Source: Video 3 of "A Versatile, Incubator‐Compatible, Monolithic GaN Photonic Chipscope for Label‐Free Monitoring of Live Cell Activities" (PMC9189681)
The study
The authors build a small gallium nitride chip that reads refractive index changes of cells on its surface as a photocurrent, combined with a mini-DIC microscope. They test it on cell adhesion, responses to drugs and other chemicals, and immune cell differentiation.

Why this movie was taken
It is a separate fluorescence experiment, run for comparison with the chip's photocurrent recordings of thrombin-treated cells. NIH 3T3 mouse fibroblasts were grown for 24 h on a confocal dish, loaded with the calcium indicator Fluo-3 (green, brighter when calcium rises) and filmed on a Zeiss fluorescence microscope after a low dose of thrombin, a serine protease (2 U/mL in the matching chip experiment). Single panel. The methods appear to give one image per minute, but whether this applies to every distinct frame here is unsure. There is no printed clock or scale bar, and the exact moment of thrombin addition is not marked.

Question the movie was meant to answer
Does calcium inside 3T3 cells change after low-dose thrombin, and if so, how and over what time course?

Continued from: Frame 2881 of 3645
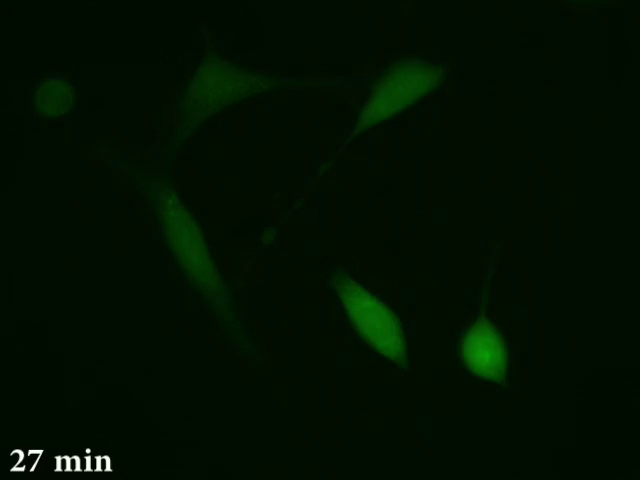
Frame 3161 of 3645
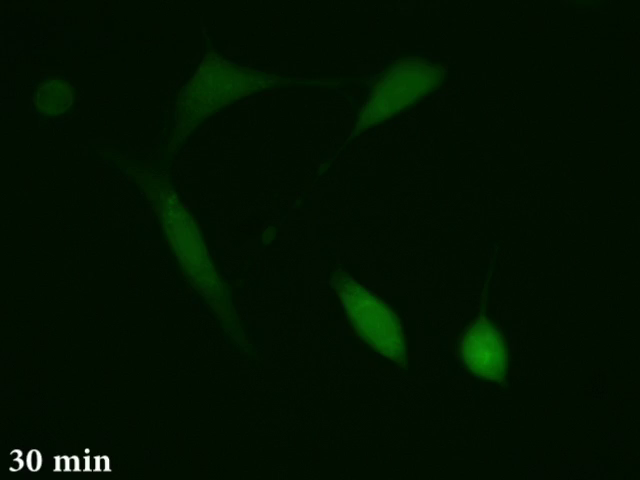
The fibroblasts show no calcium spike or wave from 27 to 30 min, but the dim pair drifts upward while the bright cells fade. Fluo-3 rises minute by minute in the dim triangular cell, by about 20% in all, and by about 9% in the dim spindle cell, while the two lower cells slip by about 6%. Bleaching and a shared display change cannot raise some cells and lower others. A slow calcium rise through entry, or focus moving toward these cells, could explain it; the steady climb is too slow for typical store release.

The dim triangular cell's process toward the upper spindle cell and the lower triangular cell's thin process both sharpen, and the round cell's rim becomes crisper, which supports some focus shift. The upper spindle cell's broad end keeps bulging, so its body is now blunt and rounded. Its process fades between its swellings, but these keep their places, which argues against retraction. The dim spindle cell's puncta persist through new time points, now adding real support for organelle-trapped dye. The plump lower spindle cell neither blebs nor contracts further.

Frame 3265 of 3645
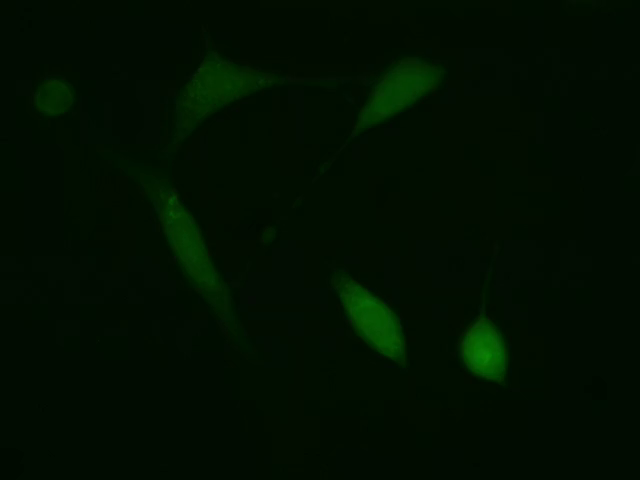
The fibroblasts remain calcium-quiet after 30 min, with no spike, oscillation or wave, but the on-screen clock has disappeared, so the pace of any further decline can no longer be read. Fluo-3 drops by about 12% in both the lower spindle and lower triangular cells, somewhat less in the upper spindle and dim spindle cells and little in the dim triangular cell, which keeps most of its recent gain. Most of this comes as one step just as the clock vanishes, and the background darkens with it, so a change in display or exposure is a likelier cause than renewed pumping by SERCA or the plasma membrane.

The dim triangular cell now shows fine puncta across its body, and those at the upper end of the dim spindle cell stand out more. Detail gained together in separate cells suggests a small refocus that reveals organelle-trapped dye, rather than local calcium release. The cells keep their outlines and anchored processes, so neither blebbing nor contraction has resumed.

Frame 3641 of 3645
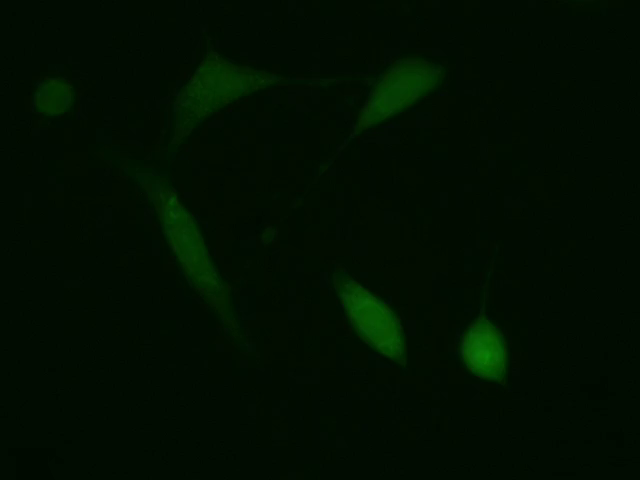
The fibroblasts end the movie calcium-quiet, with no spike, oscillation or wave. Fluo-3 slips by about 3 to 4% in the lower spindle and triangular cells and stays nearly level in the dim triangular cell. Pumps and leaks are probably close to balance, although bleaching or dye export could account for the small loss, and without the clock its pace is unknown.

The puncta in the dim triangular cell soften and those at the upper end of the dim spindle cell fade, with no flash nearby. A small refocus or organelle movement explains this better than local calcium release. All outlines hold and the blebs have not returned.

Overall, all five spread cells show an early rise after thrombin. The bright cells lose most of it by 5 to 6 min, while the dim pair rises to 3 min, declines more slowly and drifts up again late. This fits store release followed by calcium clearance at different speeds. However, refocusing at addition, dye loss and the lack of a vehicle control leave the rise's size, its cause and full recovery unproven.

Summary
NIH 3T3 fibroblasts keep cytosolic calcium low by pumping it out or into the endoplasmic reticulum. In other work, thrombin activates PAR1, and Gq signalling releases this store through IP3 receptors, while G12/13 and Rho can raise myosin tension. Here Fluo-3 was steady before loading and higher in the first view afterwards (frame 289) in all five spread cells: about twofold in the lower spindle cell, about 1.7-fold in the lower triangular, upper spindle and dim triangular cells, and less in the dim spindle cell. The bright cells held this to 2 min, then fell in steps and had lost most of the gain by 5–6 min. The dim pair peaked later, at 3–4 min (dim triangular cell about 2.1-fold), and declined slowly. No second spike or wave followed.

The cells also changed shape. The lower spindle cell blebbed after loading and was smooth by 8 min. From about 6 to 13 min its lower tip drew in and the lower triangular cell lost its corner and fine extension facing it. The spindle cell became plumper by 16–18 min, the triangular cell rounder later, and the upper spindle body blunter between 24 and 30 min. Long processes persist, so contraction is partial.

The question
The movie answers this partly. Fluo-3 indicates an early calcium rise after low-dose thrombin: compare frames 185 and 289. In the bright cells it is still high at 2 min (frame 473), falls by 3–4 min (frame 577) and again at 5 min (frame 673), is nearly flat from 8 to 13 min and then declines slowly to the end. In the dim pair it rises further at 3 min (compare frames 473 and 577) and lasts longer. The round cell dims instead, by a fifth at loading and to about a third of its starting signal by 8 min.

The onset delay and true peak cannot be measured, because focus shifted at addition, one cell was clipped and imaging was about once a minute. By the end, the bright cells are about a third dimmer than in frame 1, so bleaching, dye loss or display changes must contribute to the late decline. Without calibration or a vehicle control, neither thrombin specificity nor full calcium recovery is shown.

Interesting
1. Two neighbouring fibroblasts draw in their facing edges after most of the calcium has fallen, and the upper spindle cell becomes blunter much later. Rho-driven tension could outlast the calcium signal. The shape changes are fairly certain, the cause is not; light damage is possible. Test with vehicle, a PAR1 antagonist and a Rho-kinase inhibitor, using a membrane marker.

2. The dim pair responds on its own schedule: a later peak, a slower decline, and a late drift upward between 25 and 30 min (about 30% in the dim triangular cell) while the bright cells fade. Cells may differ in receptors or in the balance of release and entry; in NIH 3T3 cells, entry after store emptying depends on STIM2 helping STIM1 engage Orai1 (PMC5983841). Focus could contribute, so confidence is moderate. Test with a ratiometric dye, locked focus and calcium-free medium.

3. The upper spindle cell's long process becomes beaded from about 9 min, with a distal swelling distinct by 11–13 min and faint links later. Tension or cytoskeletal loss could bead a thin process, or organelles could collect there. Focus is steady as the swelling emerges, so I am fairly sure of the beading. Test with z-stacks and actin, tubulin and membrane labels.

4. The lower spindle cell blebs only early, and the blebs outlast most of the calcium fall, far longer than the 1–2 min retraction described elsewhere (PMC4632591). Calcium may start blebbing and myosin sustain it. Confidence is low because of refocusing and addition stress. Test with BAPTA, blebbistatin and vehicle, imaging every second or so at locked focus.

